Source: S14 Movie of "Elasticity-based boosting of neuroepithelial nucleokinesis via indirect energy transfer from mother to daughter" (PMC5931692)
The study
Neural progenitor cells in the embryonic mouse cerebral wall are elongated, divide at the apical surface and move their nuclei with the cell cycle. The authors combine live imaging, mechanical tests and simulation to ask how forces act on these movements around mitosis.

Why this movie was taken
To follow actin in one progenitor and its daughter cells in cultured cerebral wall (mid-embryonic mouse, about E13; no drug treatment mentioned). Lifeact-EGFP (white), introduced by electroporation into scattered cells, reports F-actin. En face confocal stacks (over 20 µm from the apical surface, 0.5 µm steps, every 1 min) are 3D reconstructed. The opening is a single view with a clock starting at 0 min and a 10 µm bar; the apical side appears to be down (not labelled). The end shows a section of the soma, the 3D view with arrowheads (probably the section level), and a graph to 200 min of Lifeact-EGFP intensity, long-axis length and section area. The time course may be replayed between these layouts.

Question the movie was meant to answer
Where is F-actin in the cell over time, and how does cell shape change, before, during and after division?

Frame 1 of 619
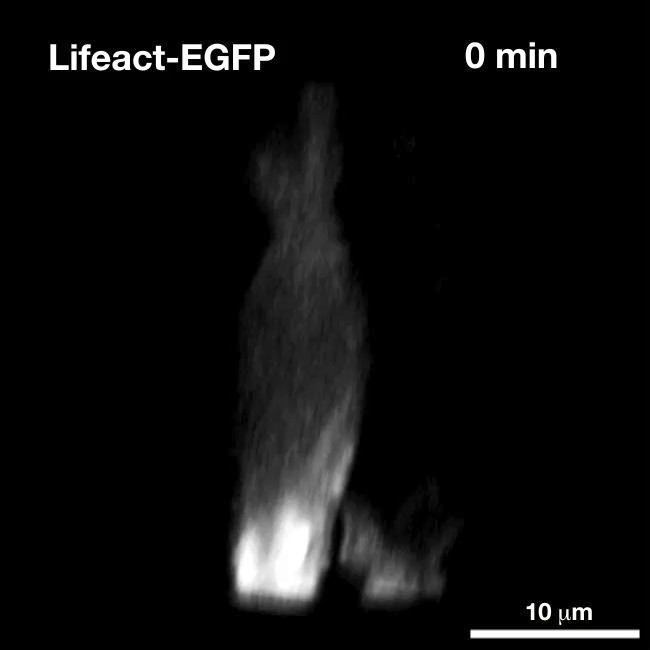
This is a neural progenitor in the embryonic mouse cerebral wall, a pseudostratified epithelium whose thin cells hold on to the apical (ventricular) surface by an endfoot while a basal process extends the other way. From other work, the nucleus travels apically in G2, the cell rounds up and divides at the surface, and the daughter nuclei then move basally. Actomyosin underlies both the adherens-junction belt that anchors the endfoot and the cortical tension that rounds a mitotic cell, so Lifeact-EGFP can show where the cell may be building force-bearing cortex among crowded neighbours.

The progenitor is not yet round. Its soma is a long spindle, about 7 µm across, tapering basally into a narrower process, so the nucleus, itself unlabelled, probably fills the swelling and is still descending in G2. F-actin is strongly polarised: it is densest in the apical endfoot, in two patches that are probably the junctional belt and adjoining lateral cortex seen from the side, with a weaker streak running up one flank. The rest of the soma has only faint signal and no bright continuous cortex. The dimmer fragment alongside probably belongs to a neighbouring labelled cell's apical end. Mitotic rounding should redistribute this actin around the soma.

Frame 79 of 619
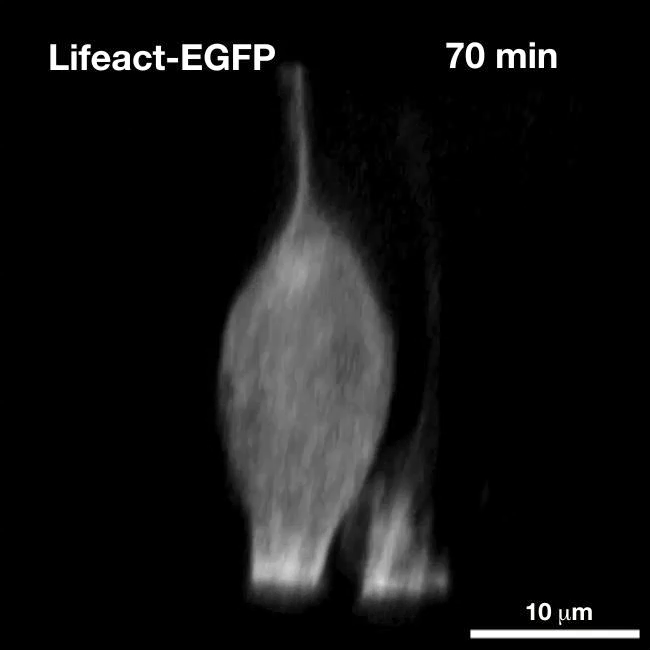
The progenitor is probably entering mitosis: it is rounding up and redistributing F-actin from its endfoot over the whole soma. For about 50 min it kept strong apical actin and small, short-lived protrusions near its basal shoulder, while its basal neck slowly broadened to about 4 µm, perhaps with cytoplasm displaced by the descending nucleus. From 50 min the endfoot dimmed, a flank brightened and then the whole soma did, while its outline became smooth. The neighbour's endfoot did not fade, so bleaching is an unlikely cause. Lifeact also labels some unpolymerised actin, so this surface view cannot prove that all the new soma signal is cortex.

The soma has widened from about 8 to 10 µm, and from about 65 min its broad basal neck narrowed, within little more than ten minutes, to a thread about 1 µm wide. Cytoplasm was probably drawn into the soma as cortical tension rose, perhaps helped by mitotic swelling. The cell keeps a narrow, actin-rich endfoot, so it remains anchored apically and its rounding is incomplete.

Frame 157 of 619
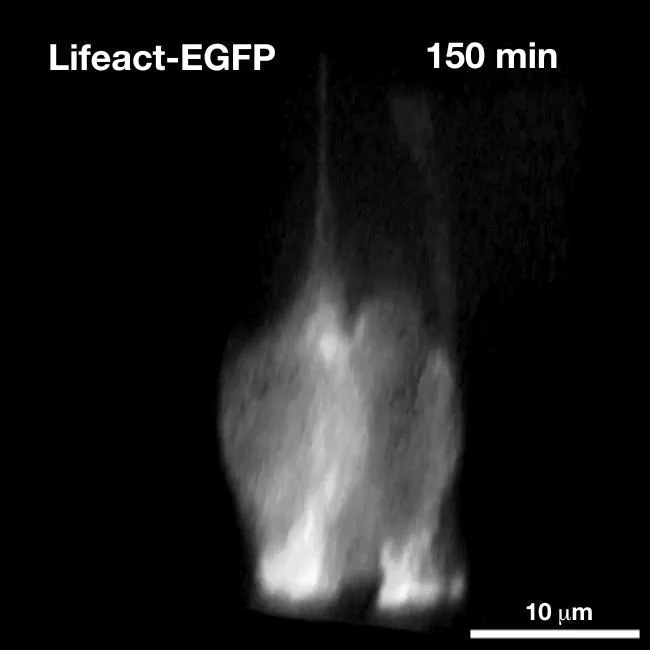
The progenitor finished rounding against the apical surface and divided. Between 70 and 130 min its soma settled apically and widened from about 10 to 14 µm, becoming nearly spherical, while the apical neck merged into it and F-actin became more even over its surface. This fits a tense mitotic cortex, probably helped by swelling, pushing aside neighbours. Rounding took about an hour, so the cell at 70 min was probably still in late G2 or prophase. Between about 90 and 100 min a bulge travelled down the basal process at roughly 1 µm per min and merged with the soma, probably a packet of cytoplasm, so the thin process still passes material apically.

By 140 min a bright F-actin seam ran apicobasally between two dimmer daughters, marking the cleavage furrow or their new contact. Division was therefore side by side along the surface, and the pair spanned about 17 µm. By 150 min it had narrowed to about 14 µm, perhaps as neighbours pushed back or the daughters relaxed. F-actin is now strongest apically, where new junctions may be assembling, with a small basal focus near the thin process, which persisted throughout.

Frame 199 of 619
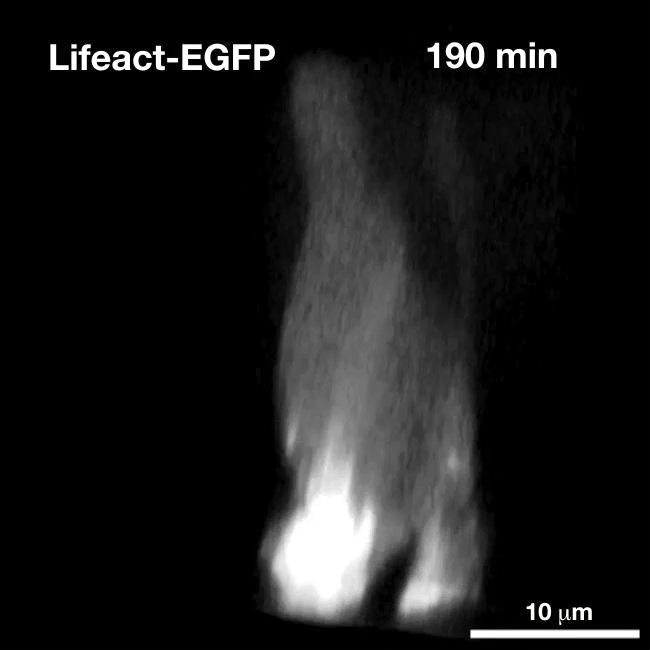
The daughters have left the rounded mitotic state and are becoming elongated epithelial cells again, while F-actin returns to their apical ends. The daughter that inherited the basal process leads: by 160 min its thread had opened into a broad cone, and it is now about 4 µm wide at the top of the imaged volume. Its soma slimmed and shifted basally, so cytoplasm, and probably the nucleus, is moving into the process. Its sister shows no comparable process and lagged nearer the surface, as reported for other progenitors in mouse cortex, where the process-inheriting daughter moves more directly (PMC4309187). The pair narrowed from about 14 to 12 µm, consistent with squeezing by neighbours, though the daughters' own contractility could contribute.

The F-actin seam between them sharpened at 160 min, then faded as the somata dimmed and apical signal rose to saturation. This probably reflects rebuilt junctional and endfoot cortex. By 180 min a smaller bright lobe stood beside the main apical mass on the sister's side and later merged with it, so both daughters may be rebuilding their apical ends. The separate apical patch beyond the gap has been present since before division, so it is mainly the neighbour's endfoot, as is the faint strand running basally from it.

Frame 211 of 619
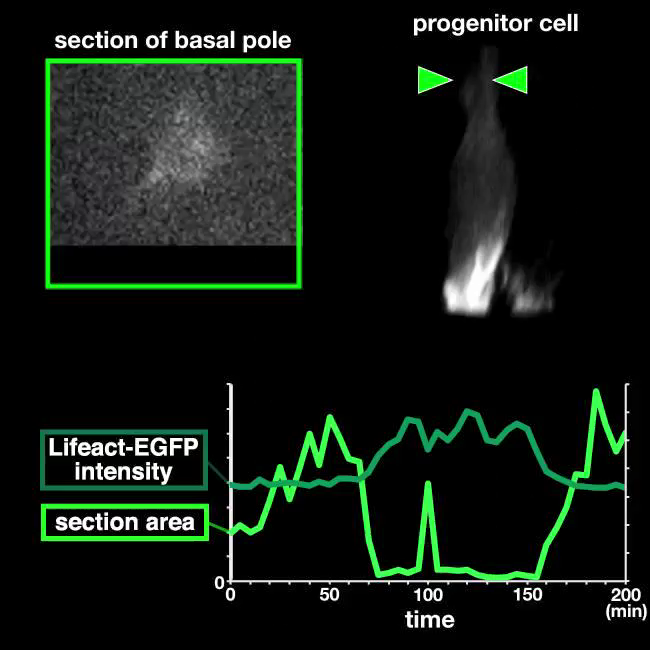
The movie returns to the start of the time course, so the cell is the undivided spindle again, with actin strongest at its endfoot; the new evidence is the measured sequence. The basal pole first widened, its section area growing about threefold between 15 and 50 min, then collapsed to near zero by 75 min, mostly after 65 min. Lifeact-EGFP intensity stayed flat until about 65 min, rose during that collapse and remained high until about 145 min. This supports actin-rich cortex pulling the basal soma inward, although timing alone cannot exclude neighbours squeezing it. Intensity then began to fall before the basal section reopened at about 155 min, as expected if a relaxing cortex let contents flow basally. The lone area spike at 100 min coincides with the bulge that travelled down the process, so it is probably a real, brief widening.

The early widening matches the basal neck that broadened before rounding, perhaps with cytoplasm displaced by the descending nucleus.

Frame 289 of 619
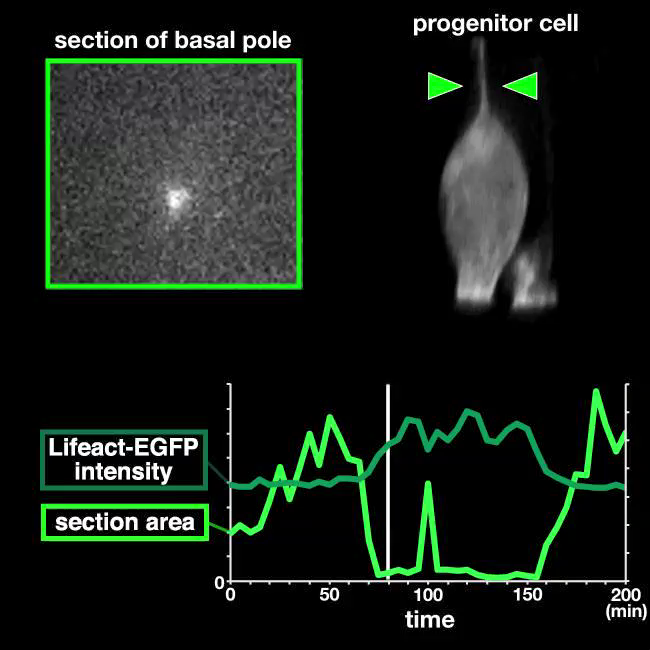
The basal soma appears to come under even tension before it collapses, which strengthens the case for a contracting cortex. Until nearly 60 min its cross-section was irregular, with an actin-rich fold or protrusion from about 10 to 30 min, as expected of a soft cell moulded between neighbours. Just after 60 min it became nearly circular before it had lost much area, while the soma outline was smooth and F-actin had left much of the endfoot for the whole soma. From about 68 min the section shrank on all sides while staying compact, and by 80 min the same level held only a small bright spot, the thin process, while the soma below had widened.

Squeezing by neighbours would more readily leave a flattened or angular section, so a circle that then closes evenly suggests the cell's own cortical tension, perhaps with swelling. The noisy section shows at most a faint brighter edge as it shrinks, so the cortex itself is barely resolved. The process's brightness may reflect dense cortex around little cytoplasm.

Actin redistribution and rounding of the section began before measured intensity rose at about 65 min.

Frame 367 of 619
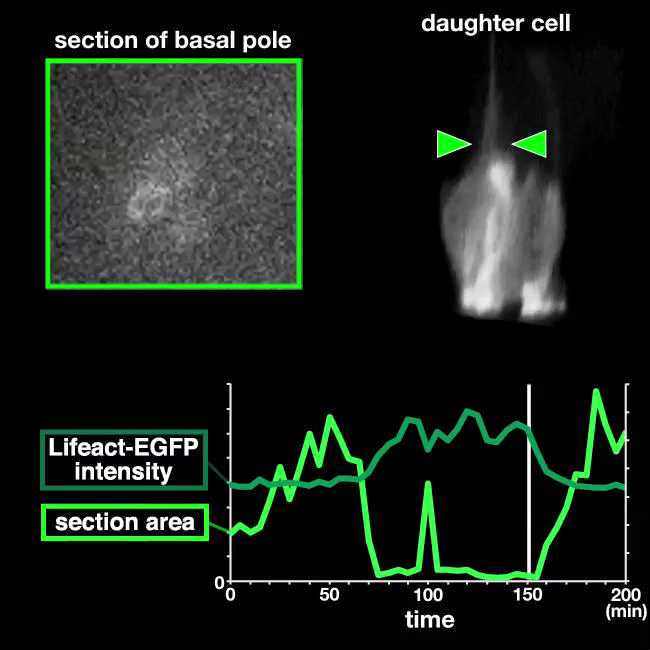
The basal pole stays almost closed throughout mitosis and begins to reopen only once the daughters have formed. From 80 to 130 min the soma shortens and rounds toward its endfoot, while the section just above it holds mostly a compact spot, the thin process. Cytoplasm is therefore kept in the soma while intensity stays high, consistent with a taut cortex. The exception is the area spike at 100 min: the bulge seen higher in the process at 90 min passes through the section and into the soma, so the neck can open briefly for contents moving apically. The section level follows the basal pole, so it is not a fixed depth.

By 140 min the F-actin seam divides the pair and the smooth basal outline has become ragged with small projections, which may be local protrusions or a loss of tension limited to the basal surface. Just after 150 min the spot widens, the section briefly shows a faint ring with a dim centre, and a weak cone surrounds the base of the process. The ring is probably cortical F-actin around incoming cytoplasm, just before measured area rises.

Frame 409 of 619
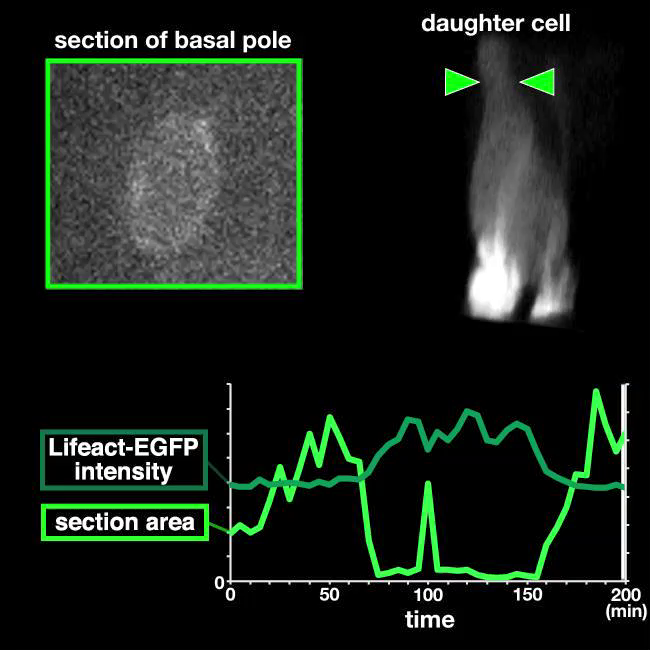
The process-bearing daughter loses its mitotic cortex and refills its basal process. Lifeact-EGFP intensity drops steeply from 150 to 160 min and reaches its premitotic level by about 175 min. A cone opens at the base of the process by 160 min, then the thread itself broadens as the soma slims, so cytoplasm, and probably the nucleus, is moving basally. Measured section area keeps rising until 185 min, then fluctuates. Its section has a brighter edge at about 160 to 170 min but is now a dim oval with only patchy edge signal, unlike the near-circle before mitosis, as expected if a softer cell is moulded by crowded neighbours.

F-actin meanwhile gathers apically, swelling into a dense mass by about 180 min below this daughter as the seam against its sister fades from the basal end. The mass may include part of the sister's apical end. The sister stays lower, without a comparable process.

The process opened before that mass peaked, so apical actin is unlikely to start the flow. Relaxing cortex may permit it, while neighbours supply a push: in a companion movie of the study, daughters whose surrounding processes were cut by laser failed to leave the subapical zone over 80 min.

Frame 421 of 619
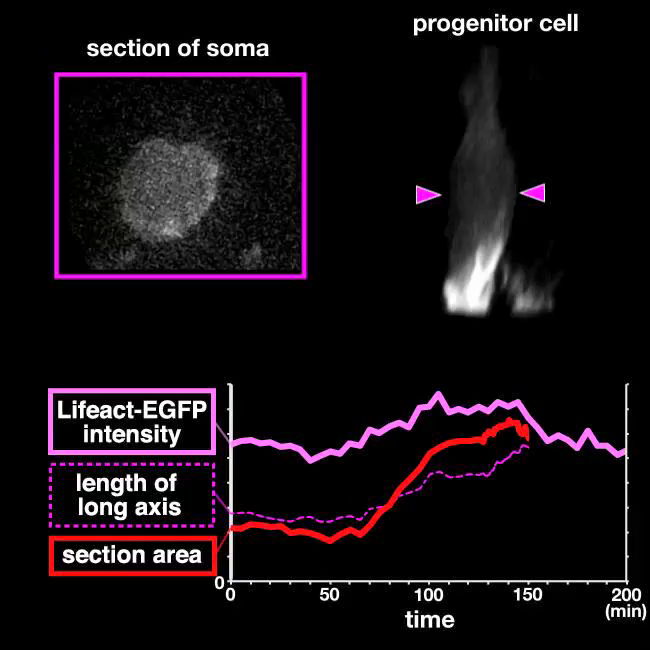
The movie returns to the undivided progenitor at 0 min, now following mid-soma. The graph shows that the soma widens just as the basal pole closes. Its section area drifts slightly down until about 50 min, then roughly triples between 65 and 110 min. The long axis grows about 1.7-fold, so the section enlarges nearly evenly, as expected of rounding. The basal pole is already closed by 75 min, so its contents could start this expansion but not finish it; soma shortening and perhaps mitotic swelling probably supply the rest.

Soma Lifeact-EGFP intensity climbs gradually from about 40 min, before widening, and stays high until 145 min, consistent with cortex building early. The current section shows mostly diffuse signal with a few brighter edge patches, so cortex is not yet distinct.

From about 130 min the long axis lengthens faster than area, probably anaphase elongation before the 140 min seam.

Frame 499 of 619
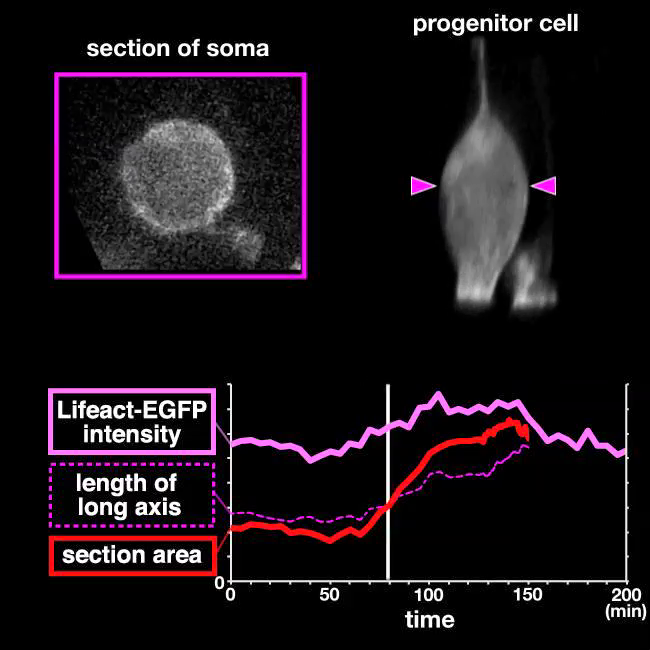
The progenitor builds a distinct F-actin cortex around its soma, and this nearly encloses the cell before the soma widens. Until about 40 min its section shows mostly diffuse signal, probably unpolymerised actin or free reporter, with only patches at the edge and no continuous rim. At 50 min bright F-actin marks parts of the edge and small projections. By 60 min the projections have largely gone and a clear rim runs around most of the edge, stronger on one side, although section area is still near its minimum. By 70 min the rim is nearly complete around an almost circular section that is only starting to enlarge, and by 80 min it persists, though uneven, around a wider one, while the endfoot has dimmed and the basal pole has narrowed to its thread.

This order fits a cortex that assembles in patches, smooths the surface and then helps round the soma as basal contents enter it. Myosin and tension are not shown, so contraction remains an inference, and swelling may contribute to the widening.

The whole-soma brightening in the surface view is therefore at least partly cortical.

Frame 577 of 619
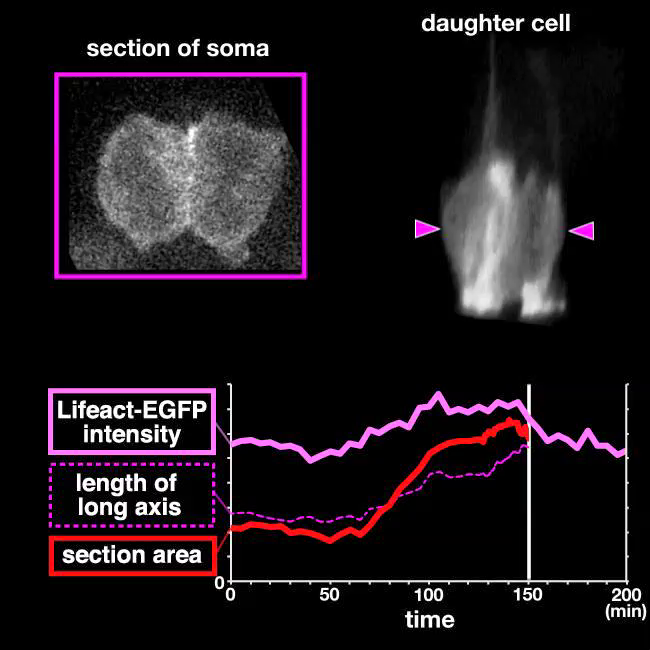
The progenitor completes its mitotic cortex, cleaves, then begins to lose that cortex as its daughters press together. By 110 min a nearly continuous F-actin rim encloses a round soma whose section area is levelling off. The neighbour's apical end, a broad patch until 100 min, is now a thin, bright streak bent along the soma's flank, so the rounded cell is probably compressing it.

At 130 min the rim is complete and the section oval, which fits early anaphase elongation along the division axis. By 140 min deep clefts separate two round, rimmed daughters, with F-actin densest where they meet, as expected of a contractile furrow becoming a new contact. By 150 min the contact is longer, the rims are weaker and the outlines angular, while the neighbour's end has thickened again. Softening daughters are probably being flattened by their surroundings, perhaps with help from adhesion. The daughters' mid-somata stayed round until after 140 min, so any earlier loss of even tension was confined to their basal surface.

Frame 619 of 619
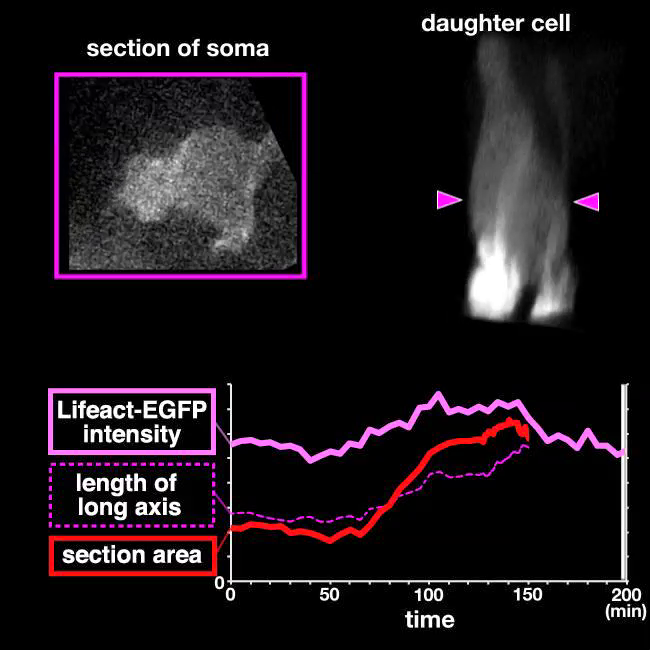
The daughters finish dismantling their mitotic cortex and become soft, elongated epithelial cells, with F-actin concentrated apically again. Mid-soma Lifeact-EGFP falls to about its premitotic level by 160 min, then changes little. The contact between the daughters is still bright at 160 min but loses its distinct line from about 170 min, although the cells remain pressed together. Their rims give way to diffuse signal and an angular, indented outline with short-lived, actin-rich projections, the brightest at 180 min, alongside a small rise in intensity. Such projections resemble those before rounding and may explore gaps between neighbours, whose pressure probably moulds the outline.

Meanwhile dense F-actin fills the apical end below the process-bearing daughter as its basal cone keeps broadening, and a smaller lobe on the sister's side joins it, so the sister's endfoot probably contributes. Actin probably shifts from cortex to endfoot, though new assembly could contribute.

This mid-soma intensity recovers about 15 min earlier than that of the basal section, so cortical relaxation was well advanced as the process opened.

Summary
A neural progenitor remodels its F-actin to switch between a slender epithelial shape and a mitotic sphere while staying anchored apically. Until about 50 min it is a spindle with F-actin densest in its endfoot, and its basal pole widens from 15 to 50 min, perhaps as the nucleus descends. From about 50 min the endfoot dims, patchy F-actin appears at the soma edge, and the outline smooths. A rim runs around most of the soma by 60 min and is nearly complete by 70 min; the basal pole becomes circular, then closes to a thread by 75 min, and the mid-soma section roughly triples in area between 65 and 110 min. A bulge in the process moves down into the soma at 90 to 100 min. The rim is complete by 130 min, and an F-actin-rich cleft separates side-by-side daughters by 140 min. The rims then weaken, soma intensity falls by 160 min, and the basal process reopens from about 155 min. Cytoplasm, and probably a nucleus, moves basally as F-actin fills the apical end. A contracting cortex is the likeliest driver of rounding. Its relaxation, with a push from compressed neighbours, is the likeliest cause of basal return. This movie shows neither tension nor force.

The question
The movie answers it clearly for this one cell's F-actin and overall shape, and only partly for cortex at the basal pole and later daughter shape. Before division, F-actin is mainly apical in a spindle (frames 1, 421). During rounding it forms a soma-wide rim as the basal pole closes (frames 79, 289, 499, 577). At division it concentrates between the daughters (frames 157, 577). Afterwards it returns apically as they elongate (frames 199, 409, 619). Two further cells in a companion movie share the basal thread, the seam between daughters and the apical return. The basal section is noisy, with only a faint, brief ring just after 150 min (frame 367). Mid-soma area and length stop at 150 min, and nuclei are unlabelled.

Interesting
1. The daughters differ: the one with the basal process leads basally, as known for mouse cortical progenitors, where inheriting the process makes nuclear movement more directional (PMC4309187). The lead is clear. Whether she also gathers more apical F-actin is not, because a smaller lobe on the sister's side merges with the dense mass. The faint strand beside the sister was there before division and rises from the neighbour's endfoot, so it is probably the neighbour's. Test: label membrane and nuclei sparsely, track many pairs, and cut the process by laser.

2. The basal thread stays almost closed until F-actin falls after 150 min, then refills, yet it lets one bulge pass apically at about 100 min. The taut neck may hold cytoplasm in the soma. A companion movie agrees with a need for contraction: with myosin II inhibited, mitotic somata moved basally. I am fairly sure of the order, less of the neck's role. Test: image myosin, ablate the neck cortex in mitosis, and inhibit ROCK locally.

3. A neighbour's apical end thins against the round soma by 110 min and thickens by 150 min. Neighbours may store and return mitotic pressure, helping to push daughters basally. The deformation is fairly clear, elastic return not shown here, but in a companion movie daughters stayed apical when the processes around them were cut by laser. Test: label all membranes, and measure neighbour recoil around a labelled pair at 140 to 160 min.

